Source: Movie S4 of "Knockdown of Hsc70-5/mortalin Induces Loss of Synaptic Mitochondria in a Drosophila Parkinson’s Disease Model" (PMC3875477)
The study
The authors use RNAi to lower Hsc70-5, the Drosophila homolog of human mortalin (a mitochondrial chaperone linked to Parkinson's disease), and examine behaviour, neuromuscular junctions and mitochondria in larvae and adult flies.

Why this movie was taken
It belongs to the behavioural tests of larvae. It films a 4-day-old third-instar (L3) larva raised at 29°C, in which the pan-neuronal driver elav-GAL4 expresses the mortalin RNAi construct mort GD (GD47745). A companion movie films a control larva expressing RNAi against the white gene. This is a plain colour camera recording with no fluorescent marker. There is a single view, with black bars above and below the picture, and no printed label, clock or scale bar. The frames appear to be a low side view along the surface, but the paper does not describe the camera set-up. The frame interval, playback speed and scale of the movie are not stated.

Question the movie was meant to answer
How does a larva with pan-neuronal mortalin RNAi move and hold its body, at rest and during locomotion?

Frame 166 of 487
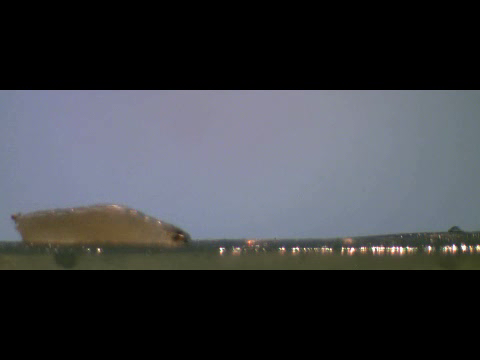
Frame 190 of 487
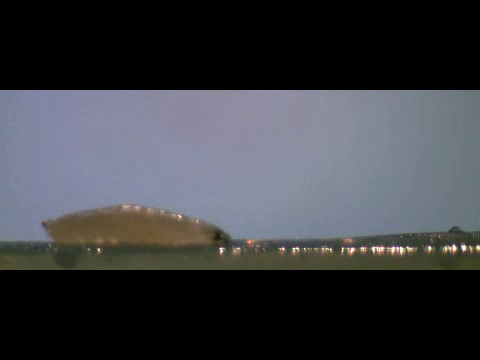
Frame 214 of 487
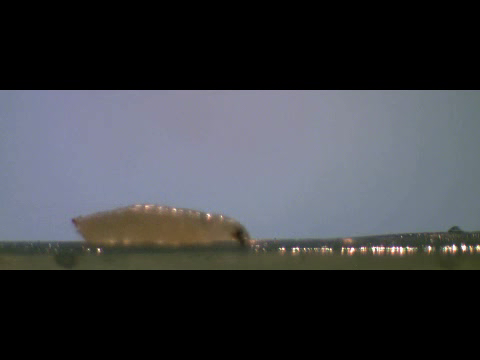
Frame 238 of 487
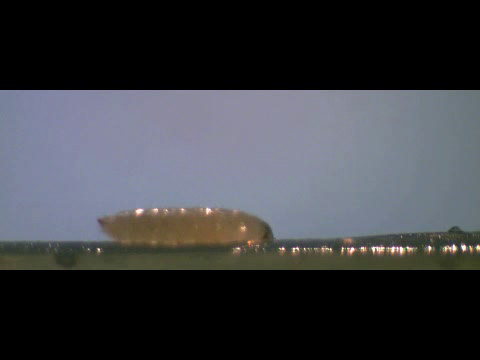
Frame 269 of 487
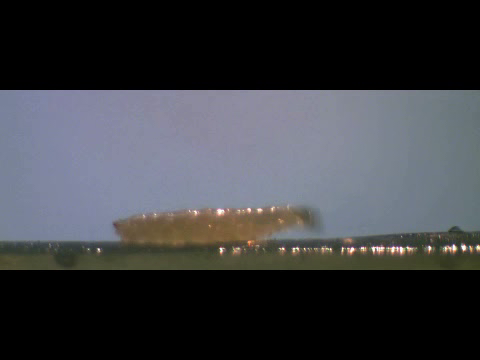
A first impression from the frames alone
The terminal segment stays undercut and off the surface through the whole crawl. Seen: in every displayed image with the tail in view, the tip overhangs the rearmost footing. The gap is small at 180 and 231 and wide at 206 and 435. The back mostly slopes down to the tail, so this is not a strong tail flip. Established: normal larvae use the terminal segment and tail processes as an anchor before a forward wave, and dorsal-ventral imbalance of posterior muscles is the usual explanation for tail flips in axonal-transport mutants. Inference: knockdown may weaken ventral drive through the longest motor axons and give a mild form of that posture. The notes report a grounded rear in the crawling control, but there is only one animal per genotype, and wetness or body size could contribute.

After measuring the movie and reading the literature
Fly larva's tail overhang has no proven cause
This mortalin-knockdown fly larva's tail tip overhangs its rearmost foothold in every image; the one control larva does so too, but mainly once it has nearly stopped, and with one animal of each kind the films cannot say whether the gene matters.

The decisive test cannot be run: there is one larva of each genotype, and no control crawling at the same pace on the same surface. What follows describes two animals.

A fly larva carries its posterior spiracles on the upper part of its tail, so in side view a tip projecting behind the belly's last contact is not surprising (established anatomy). The first reader saw such an overhang throughout this knockdown larva's crawl and suspected weakened ventral drive in its last segments.

The overhang is real. It is at least a tenth of body height in 40 of 41 independent images, with a median near a quarter, and the frames named as narrow and wide are as described. It spans only about 5% of body length and the tip never reaches the top of the body: a sloping rear, not a tail flip.

The control gives a mixed answer. While crawling fast it passes the same mark in only 3 of 25 images; once nearly stopped, in 8 of 8. The posture is thus within a control larva's range, and the reader's own refutation test is partly met. It is not fully met, because that larva was hardly moving and its head was out of view.

I first thought a dark wedge at the control's tail, perhaps liquid, hid an undercut. Measuring above the wedge disproved that as a full account: 41 of 41 against 5 of 25 images, stable across three thresholds. Pace fails for the knockdown too, which overhangs equally when stepping and when still. Its tip is also slightly higher relative to the body than the control's. These results count against my reading and leave a genuine difference between two animals.

Is it the gene? The authors looked for posterior impairment, knew the tail-flip phenotype, and reported no abnormal posture. Their Fig 4B shows a control with a high projecting tail at least as marked as the knockdown's. Righting, muscle length and terminal size are normal in this line, although its nerve terminals hold fewer mitochondria. A later paper again finds these larvae normal in righting. Normal larvae plant and lift tail processes with each wave, low-friction surfaces alone change tail behaviour, and kinesin larvae show a true flip.

I judge ordinary tail shape, varying with pace, surface and individual, the most likely account (about 65%, inference). A mild motor effect is possible (about 12%) and untested. The film shows a posture; it does not show a cause. Side views of many larvae of each genotype on one dry surface, matched for pace and stride phase, would decide.

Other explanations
1. Mild posterior motor weakness or dorsal-ventral imbalance from mortalin RNAi (first reader). For: undercut in 41 of 41 main holds v 5 of 25 early control holds; slightly higher tip and about half the control's early tail speed; fewer NMJ mitochondria in this genotype (Fig 5). Against: control reaches it in 8 of 8 late holds; no tail flip; righting, muscle length, NMJ size and boutons normal in mort GD (Fig 4); one animal each; muscle drive untested. About 12%.
2. Individual differences alone (body shape, fullness, roll, exact age) or camera angle, as one named component of the leading explanation. For: n=1 each. Cannot be tested here; counted within the 65%.
3. Grip or slip on a different surface. For: the dark wedge is almost only in the control, so the surfaces or wetness may differ; main has 6 backward tail steps of 1-5 px, control none. Against: <=5 px, close to tip stretching and error. About 10%.
4. Video or outline artefact. Frames repeat, but outlines follow the body in the images checked, results hold at three thresholds, and the same code finds both small and large overhang in the control. About 3%.
The remaining ~10% is none of these.

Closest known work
Nearest: PMC3875477 (source, opened): same film and the same posture class judged normal; Fig 4B pictures an overhanging control tail. It does not describe or measure the overhang. Left as new: only that this one larva stays undercut through its crawl while the one control mostly does not until it slows.
PMC3510046 (opened, passages): kinesin-1 N262S in motoneurons gives tail-flipping and ascending posterior paralysis; partly rescued larvae tail-flip at control-like crawling speed. Same body region; no flip here.
PMC8526020 (opened, passages): same gene; GD larvae normal in righting at 25°C, KK sluggish. The passages read do not mention tail posture.
PMC11265794 (opened, passages): normal larvae form a tripod of two tail processes and A8 before every forward wave observed (28 waves, six animals) and remove it when the wave begins. Supports the reader's anchor statement; contact from below, not side overhang.
PMC9958210 (opened, passages): wild-type larvae show backward tail looseness on low-friction surfaces; slip, not overhang.
PMC9199175 (opened, passages): crawling kinematics imaged from the dorsal side; no side-view posture in the passages read.

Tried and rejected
Dark wedge as the whole explanation: rejected, a measure that a flared foot cannot hide still separates the films; this corrects my first version. Pace as the whole explanation: rejected for main (10 v 9 px), supported within the control. Tail flip: rejected. Backward slip: too small to claim. Threshold choice: three tried, same contrast. Failed runs: a check (outline took the black bars) and a check (missing values), fixed in 16 and 36. Not done: hand scoring blind to film, matched stride phase (both films are too coarsely sampled).

